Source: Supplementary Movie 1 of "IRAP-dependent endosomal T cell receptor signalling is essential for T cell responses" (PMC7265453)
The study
The authors use Jurkat T cells and mouse T cells, with or without the aminopeptidase IRAP, to ask where the CD3ζ chain of the T cell receptor is kept inside the cell and what this means for signalling.

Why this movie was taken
It follows living Jurkat T cells meeting Raji B cells loaded with the superantigen SEE, which makes the two cell types form an immune synapse. By file order and text this is a control (wild-type) movie; Movies 3 and 4 show IRAP-knockout cells. Green is CD3ζ tagged with GFP, carried by a reporter that also contains mCherry and a ZAP-70 SH2 domain. Blue is CellTrace Violet, a dye: the methods say Raji cells were labelled, but the legend of Movies 3 and 4 says both cell types were, so this is unsure. Single panel, Zeiss LSM 510; the clock runs from 00:00 to 00:37 h:min over 38 frames, about 1 min apart. No scale is given.

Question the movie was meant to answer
Where is CD3ζ in a T cell in contact with a superantigen-loaded B cell, and does its distribution change over time?

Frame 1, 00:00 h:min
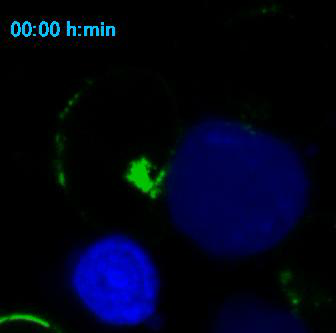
The Jurkat T cell carries its antigen receptor, the TCR–CD3 complex, both at the surface and in internal membranes. CD3ζ is the subunit richest in signalling motifs (ITAMs). Lck phosphorylates these motifs and ZAP-70 docks on them. SEE bridges MHC class II on the Raji cell to the TCR, so the T cell responds as if it had met antigen. In other work, such T cells swing their centrosome and recycling endosomes toward the contact and deliver receptor there. The experiment asks where internal CD3ζ resides and whether it stays there or moves to the synapse.

The T cell already looks polarized at the first time point. Most of its CD3ζ sits in one dense cluster just beneath the side facing the large Raji cell, with a short arm reaching toward the contact. This is probably a pericentrosomal endosomal pool, though no compartment marker confirms it. Surface CD3ζ is sparse and patchy, clearest on the membrane away from the Raji cell, and no continuous band lines the contact. The conjugate may therefore have formed before filming, or the pool may lie there by chance. This T cell shows no obvious CellTrace, which favours Raji-only labelling here. A smaller, brightly dyed cell, probably another Raji cell, lies nearby.

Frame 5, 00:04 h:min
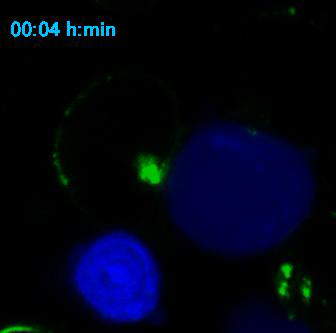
The T cell keeps its internal CD3ζ pool at the synaptic side and draws it closer to the Raji cell. The main cluster advances by just under a tenth of the cell's width, mostly in the first and last minutes, and ends compact beside the contact. The far membrane stays where it was, so the pool moves within the cytoplasm and is not simply carried by the cell. Such a short approach would fit endosomes following a centrosome pulled in by dynein, as known from other synapses, though neither is labelled here.

The arm fades to a haze along the contact, and the pool's outline, arm included, shrinks by about a third. Simple merging of the arm into the cluster would not predict this. The membranes may have left the optical section or fused at the surface, but no CD3ζ band builds up along the contact. CD3ζ on the far membrane also falls by about a quarter, so a focus change or bleaching probably contributes.

A T cell leaving the field shows a bright, unbroken CD3ζ arc along its edge, so such a band can be seen when it exists. Beside the Raji cell's opposite side, CD3ζ puncta brighten within a minute, probably the vesicles of another T cell entering the focal plane.

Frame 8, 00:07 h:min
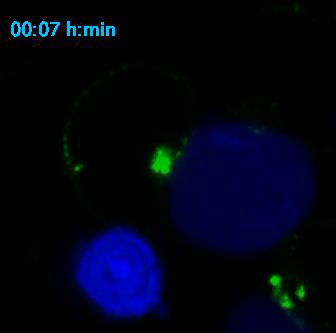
The T cell shifts its whole body along the Raji cell and slightly toward it, and carries its internal CD3ζ pool with it. Its far membrane and the pool travel about the same distance in the same direction, so in this interval the pool is hardly being transported within the cytoplasm. It stays compact beside the contact, as an endosomal cluster held near a docked centrosome would.

A few CD3ζ puncta appear between the pool and the Raji cell, in a short row along the contact from 00:05 onward. They could be vesicles leaving the pool or surface receptor microclusters engaging SEE–MHC; this resolution cannot separate the two. They remain far dimmer than the pool. The pool's outline is a little smaller than at 00:04, and its signal looks saturated, so a modest loss into these puncta would not show.

On the far membrane, the brightest patch sits slightly inward by 00:07, perhaps through endocytosis or membrane folding. The neighbouring T cell's CD3ζ clusters rearrange beside another dyed cell, where a faint CD3ζ line appears.

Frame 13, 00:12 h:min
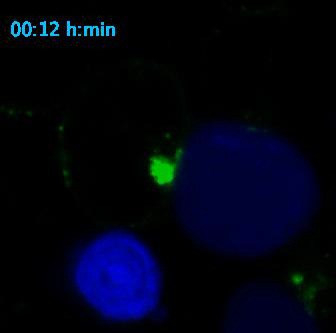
The T cell holds its CD3ζ pool at the synapse, where it looks larger, and does not spread it along the contact. The outline grows by about a third within the single minute to 00:10, broadening toward the Raji cell, then shrinks back partway by 00:12. Recycling endosomes could be converging on a docked centrosome. A focus shift is at least as likely, because a far-membrane spot brightens in the same minute. The saturated signal cannot show whether the pool became denser.

The earlier row of contact puncta fades by 00:09. By 00:11–00:12 a short CD3ζ streak lies between the pool's flank and the Raji cell, and a few small puncta sit beside the pool. These may be vesicles trafficking to or from the membrane, or receptor clustered there; no fusion is resolved.

On the far side, the inward patch lies clearly inside the membrane at 00:08 and is gone by 00:09. A bright spot sits on the membrane at 00:10–00:11, but it need not be the same structure. An endocytosed cluster that left focus and a transient membrane fold both fit. The neighbouring T cell's clusters dim and break up, probably partly by leaving focus.

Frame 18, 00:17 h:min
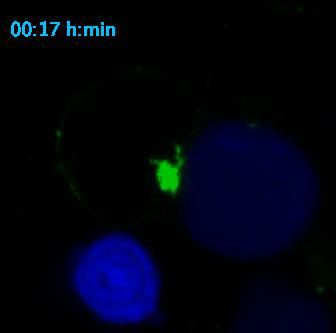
The T cell keeps its CD3ζ pool docked beside the synapse while the pool's membranes remodel locally. The Raji cell recedes slightly and the pool follows it by a similar distance, although the far membrane stays almost still. The store therefore keeps its spacing from the contact and not from the cell's rear, as a tether near the synapse would predict.

The pool lengthens along the contact and loses its compact outline. The streak on its flank lasts through every minute of this interval, so it is more stable than the earlier row of puncta. By 00:17 it forms a beaded arm joining the pool to the contact zone, and a second short arm points back into the cytoplasm. These are probably tubules and vesicles of recycling endosomes moving on microtubules around a docked centrosome. Part of the streak could still be surface receptor, but CD3ζ does not spread along the rest of the contact.

CD3ζ on the far membrane dims slightly, and the neighbouring T cell's clusters condense into one or two spots, then mostly fade, probably through focus drift or bleaching.

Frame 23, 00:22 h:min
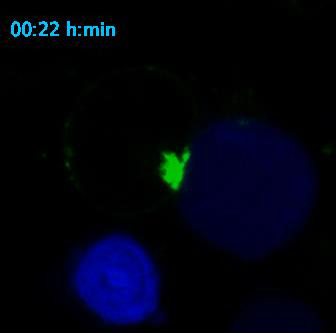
The T cell keeps its CD3ζ store docked at the synapse while vesicles and tubules at its edges keep turning over. The beaded arm toward the contact shortens by 00:18, stays attached, then thickens into a stout prong touching the Raji side by 00:22. The cytoplasmic arm breaks up: one punctum stands apart from the pool at 00:19 and is lost a minute later, while short projections form on the pool's rear face. This suggests exchange of carriers around a docked centrosome, but the punctum's direction of travel and any fusion at the membrane are unresolved.

The far membrane and pool both shift modestly toward the Raji cell, so closer apposition probably reflects whole-cell movement more than transport. CD3ζ still forms no band along the contact.

On the far membrane, a CD3ζ patch brightens at 00:19–00:20, then splits into smaller spots. Surface receptor therefore persists there, and bleaching alone cannot explain the earlier dimming.

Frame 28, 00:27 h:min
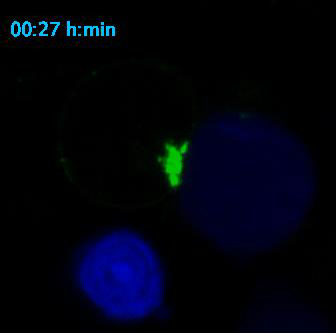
The T cell keeps its CD3ζ store anchored beside the synapse but reshapes it into a narrower body lying along the contact. The pool thins by about a quarter from 00:25, mainly by drawing in its rear face, while its front edge stays close to the Raji cell. The far membrane eases slightly away, reversing part of its earlier approach, and the pool does not follow. This is only a weak sign of a tether, because the contact-side edge also stays put: the cell widens a little, and contents lying near the contact would stay there anyway. A small focus change could also mimic it.

The prong toward the contact extends at 00:24. At 00:25 it nearly separates as a bead, but it is joined to the pool again at 00:26 and shortens into a small rod by 00:27. It therefore looks more like a bending or thinning tubule than a departing carrier. Buds appear on the rear face from 00:24, leaving one punctum beside the pool at 00:26–00:27. These are probably endosomal carriers arriving or leaving. The smaller outline could mean compaction, export or bleaching, but no CD3ζ band forms at the contact to support bulk delivery.

Far-membrane CD3ζ spots dwindle after 00:24, through dispersal, internalization or focus drift.

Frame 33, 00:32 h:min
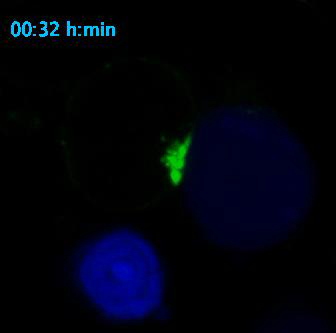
The T cell loosens its CD3ζ store while keeping it docked at the synapse. The small rod toward the Raji cell stays joined to the pool and broadens at its base by 00:28–00:29, as a tubule would. From 00:30 it aligns with the pool's front edge into a slanted spine along part of the contact, a rounded knob at one end and a tapering tip at the other. Behind it the rear face breaks into grains and short strands, feathery at 00:31, with a separate punctum in the cytoplasm at 00:31–00:32. This looks like packed endosomes separating into vesicles and tubules, probably along microtubules from a docked centrosome. Bleaching or defocus could also lower the saturation and expose structure already there; the change comes within about a minute at 00:30, with faint CD3ζ haze behind the pool, which points to focus or rearrangement more than to gradual bleaching.

The spine is the closest approach yet to a CD3ζ band, but it stays continuous with the pool and covers only part of the contact. It could be aligned endosomes or some receptor already at the membrane; no fusion is resolved. Surface CD3ζ elsewhere remains faint, with a few spots, so most visible CD3ζ is still in the store.

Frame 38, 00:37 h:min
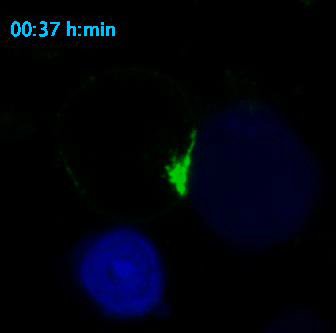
The T cell now extends CD3ζ along part of the synapse while most of it stays in the docked store. The spine's tapering tip breaks up at 00:34, leaving a faint spot ahead of it, then re-forms at 00:35 and lengthens into a thin, slightly beaded strand by 00:37. Meanwhile the cell body and store slide along the Raji cell by nearly a tenth of the cell's width, away from the strand's tip, while the tip keeps roughly its place. Much of the lengthening is therefore the store pulling away from the tip; only the last minute clearly adds outgrowth. A strand held at the contact, as bound receptor or an anchored tubule, would behave this way.

The strand follows the T cell's edge against the Raji cell and lines up with its surface outline. It could be receptor in the synaptic membrane or an endosomal tubule just beneath it; without a membrane marker, delivery to the surface is unproven.

The knob merges into the pool by 00:37, and the body fills in while its rear face stays spiky. Bleaching alone therefore cannot explain the earlier grainy look; vesicle rearrangement or focus fits better. CD3ζ also reappears as a short line on the far membrane from 00:36, so surface receptor is not all drawn to the synapse.

Over 37 minutes, the CD3ζ store remains at the synapse, remodelling continually without visibly dispersing.

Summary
T cells keep CD3ζ both at the surface and in internal membranes. In other work, synapse formation draws the centrosome and its recycling endosomes toward the antigen-presenting cell (PMC6616304). Here the Jurkat T cell already holds most visible CD3ζ in one dense store on its Raji-facing side at 00:00. The store's distance from the Raji cell falls from about a fifth to a tenth of the T cell's width by 00:07: first within a cell whose far membrane stays still (to 00:04), then together with the whole cell. It then stays docked but keeps remodelling: a beaded arm at 00:17, a narrower body with a small rod at 00:27, a slanted spine with a grainy rear from 00:30 to 00:32, and a thin strand along part of the synapse at 00:37, drawn out partly as cell and store slide along the Raji cell. This is probably an endosomal cluster tethered near a docked centrosome, exchanging tubules and vesicles, but neither structure is labelled. Far-membrane CD3ζ loses most of its brightness, although the fainter rim elsewhere changes little, so uniform bleaching alone is unlikely; dispersal, internalization or focus would fit. A short line remains there at 00:37.

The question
The movie answers this partly. In this conjugate, most visible CD3ζ lies in an intracellular store polarized toward the Raji cell, with a weak surface fraction, at every time shown. Its distribution changes: the store comes closer early (00:00 to 00:07), changes shape repeatedly, and ends with a strand along the contact (00:37), without visibly dispersing. The movie does not show the initial polarization, because the store is already synaptic at 00:00. It cannot identify the compartment or prove delivery to the membrane, and saturation hides modest gain or loss. A review from the IRAP field reports that wild-type synapses are continuously supplied from the internal pool (PMC7606930); the arms and strand here fit that but do not prove it. Conjugates differ: in the companion Movie 2, T cells carry dense CD3ζ plaques at the contact with puncta behind. One optical section of one conjugate cannot show IRAP's role; that needs Movies 3 and 4.

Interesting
1. The store extends a thin CD3ζ strand along the synaptic edge at 00:37, after earlier arms came and went. Its tip kept roughly its place while the store slid away, as if held at the contact. It could be an endosomal tubule or receptor in the membrane. Confidence is high for the strand, low for its identity. Surface-only labelling of TCR, or TIRF with a pH-sensitive CD3ζ tag, would separate them.

2. A small CD3ζ spot stays on the Raji cell's surface away from this T cell throughout the movie, with faint CD3ζ haze just outside it. This looks most like another T cell touching the Raji cell partly out of focus; Movie 2 shows contacts with CD3ζ haze behind them. Receptor-bearing vesicles shed by a T cell, as known at other synapses, remain possible. Confidence in transfer is low. Z-stacks and a T-cell membrane dye would test it.

3. The store kept its spacing from the contact when the Raji cell receded slightly while the far membrane hardly moved (00:12 to 00:17), suggesting a tether near the synapse. Its steadiness from 00:22 to 00:27 is weaker evidence, because the contact edge also stayed put. Confidence is moderate to low. Centrosome labelling with acute nocodazole or dynein inhibition would test it.

